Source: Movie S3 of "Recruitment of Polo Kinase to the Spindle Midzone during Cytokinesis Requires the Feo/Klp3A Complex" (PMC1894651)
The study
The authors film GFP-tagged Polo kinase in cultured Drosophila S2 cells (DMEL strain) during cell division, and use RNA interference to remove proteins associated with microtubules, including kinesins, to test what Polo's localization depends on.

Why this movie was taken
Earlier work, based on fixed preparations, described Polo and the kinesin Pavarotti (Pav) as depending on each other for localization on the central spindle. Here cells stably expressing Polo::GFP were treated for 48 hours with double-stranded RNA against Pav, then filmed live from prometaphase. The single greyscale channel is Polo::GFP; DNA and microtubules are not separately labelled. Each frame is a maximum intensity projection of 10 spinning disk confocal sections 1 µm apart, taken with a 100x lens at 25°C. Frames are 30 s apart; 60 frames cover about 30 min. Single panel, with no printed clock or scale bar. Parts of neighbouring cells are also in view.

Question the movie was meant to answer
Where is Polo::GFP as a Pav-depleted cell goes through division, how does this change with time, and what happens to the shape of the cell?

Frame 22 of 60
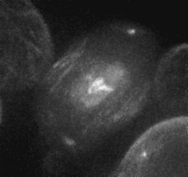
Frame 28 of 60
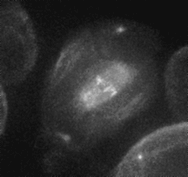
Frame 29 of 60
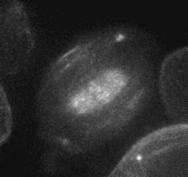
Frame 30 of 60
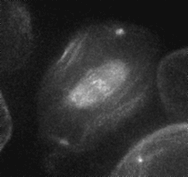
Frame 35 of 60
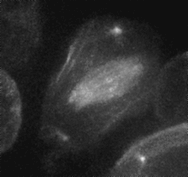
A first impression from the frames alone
Central spindle lengthens and turns while the poles stop and then approach. Seen: the Polo-marked oblong grows markedly and slims (frames 22-41) and turns well away from the pole axis by frame 44, while the centrosomes stop separating and then approach. Normally midzone sliding and pole separation are thought to be mechanically linked. Inference: without centralspindlin crosslinking, overlaps may keep sliding or growing, but their ends no longer push on the poles or nuclei. The projection may hide part of the tilt.

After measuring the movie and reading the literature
Middle spindle lengthens and turns as poles stall
In the one filmed fly cell lacking the motor protein Pavarotti, the Polo-coated bundle in the middle of the dividing cell grew about 1.6- to 1.8-fold longer in projection and turned roughly 40-50 degrees away from the line joining the two spindle poles, while the poles stopped separating and then came back together; the cause was not tested.

The tests that would settle the cause cannot be run on this file: there is no tubulin, chromosome or z data, and no cell with furrowing blocked while Pavarotti is intact. What follows is one Pav-depleted cell (1 of 1).

After chromosomes separate, microtubules between them form an antiparallel bundle, the central spindle. In this cell its Polo-coated length holds at about 47-51 px through frame 22, then reaches about 90 px at frames 40-41, roughly 6 to 10.6 um in projection; a different method gives 1.6-fold, and both edges move outward. It does not slim as claimed: width stays at 26-31 px until frame 38. Pole separation is flat at 121-128 px, then 113-124 px, and falls clearly only from about frame 40. The bundle lies near the pole axis until about frame 20, 21-33 degrees off soon after, and 43-50 degrees off at frame 44, turning in steps. Its fibres are oblique too. To be all projection, the rod would have to span nearly the whole 9 um stack; partial tilt remains possible.

The proposed mechanism is only partly supported. The klp3A cell (1 of 1) also keeps a long rod, which extends modestly, about 98 to 104 px after frame 22, as its poles approach. The feo cell shows no clear growth. In the measured control, poles collapse from 114 to 47 px while a short midzone survives, so pole approach over a persisting midzone is ordinary. But when the control midbody later lengthens, the poles re-separate too, so coupling there is not excluded. Strong turning was seen in the Pav cell only, and none of the other cells shares its lack of a deep furrow and of Pav. Furrow loss, cell shape and loss of centralspindlin therefore cannot be told apart; the cell's long axis may already have been off the pole axis before the turn, though that fit is weak.

Sliding is not shown. Total Polo on the bundle rises about 1.7-fold during growth, and the paper describes late spreading of Polo along these microtubules.

Fig 2 shows one tilted frame at 12 minutes, without comment; the text says the central spindle collapses early. In this cell about ten minutes of growth precede dissolution. The nearest paper is the source itself. Related work covers Pav as a possible brake, midzone rupture, elongation without MKLP1, and mispositioned central spindles after Tws loss. Several Pav papers were not opened. What is left as new is a measured time course in one cell.

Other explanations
1. Polo spreads along existing microtubules instead of the bundle lengthening (about 30% as main cause). For: the paper describes late Feo-independent spreading; summed Polo rises 1.7-fold; Map205/PP2A-Tws controls Polo loading there. Against: edges already present at about +/-25 px move out steadily, and length rises after mean signal falls (f36-42). Seen: both signal and length. Untested: microtubule length.

2. Projection (about 10% as the whole cause). A 90 px rod seen as 51 px needs 55 degrees of tilt spanning about 8.8 um, nearly all of the 9 um stack. Partial tilt cannot be excluded; no z-data.

3. Loss of Pav's specific crosslink or brake lets sliding run on (about 12%). For: Pav bundles microtubules and is proposed as a brake. Against: modest lengthening also with Klp3A depleted (Pav not imaged there); sliding never measured.

4. Cell shape turns the rod (about 40%, overlapping the best reading). The left flank is indented at f33-43. The outline fit puts the cell long axis at 37-47 degrees already at f10-20, off the pole axis before the rod turns, and at 35-43 at f36-48; the rod first turns toward that axis, then beyond it (5-12 degrees at f44). The fit is weak: it merges with a neighbour at f16-20 and misses dim poles later.

5. Phototoxicity, drift or splice (about 5%). No abrupt frame change; light damage to furrowing cannot be excluded.

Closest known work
Nearest opened: PMC1894651 (the source): same cell; tilt visible in one panel, collapse and furrow failure reported, long thin klp3A spindle reported. Left as new: only the measured time course of lengthening and turning on non-separating poles in one Pav-depleted cell.
PMC8098747 (opened): human cells; individual depletion of PRC1-binding motors including MKLP1 did not stop spindle elongation, most slowing it. Pole and kinetochore distances, no oblique midzone.
PMC4557309 (opened): C. elegans midzone ruptures under cortical pull without centralspindlin-PRC1 binding; here it persists.
PMC4838857 (opened): Pav bundles microtubules, proposed brake on kinesin-5 sliding; cites tum mutants with robust antiparallel bundles between sister nuclei. No lengthening or turning in passages read.
PMC11682627 (opened): Tws-depleted D-Mel cells have splayed central spindles often mispositioned relative to nuclei; similar geometry, other perturbation.
PMC3080273, PMC6003134 (opened): S2 anaphase B and ultrastructure, baseline only.
PMC6616649, PMC6200392 (search abstracts only): PRC1/KIF4A control of overlap length and sliding.
PMC2873223, PMC2742194, PMC4302008: relevant Pav work seen only as references in a check, not opened; prior description cannot be ruled out.

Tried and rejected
'Slims' rejected for frames 19-38. Smooth rotation rejected: it is stepwise. Pav as the demonstrated cause rejected: modest lengthening with approaching poles in klp3A, and pole collapse over a surviving midzone in control. My earlier use of control midbody lengthening as evidence of uncoupling is withdrawn, because the poles re-separate at that time. Feo lengthening not claimed. Pure projection judged implausible by stack depth. Splice rejected. Texture angle before frame 28 discarded (midline stripe dominates). S5 segmentation before f14 (merged with poles) and after f38, control after f78 and feo f26-28 and f32 not used (a check overlays). Ellipse fits weak. No search found a midzone lengthening and turning after Pav loss.

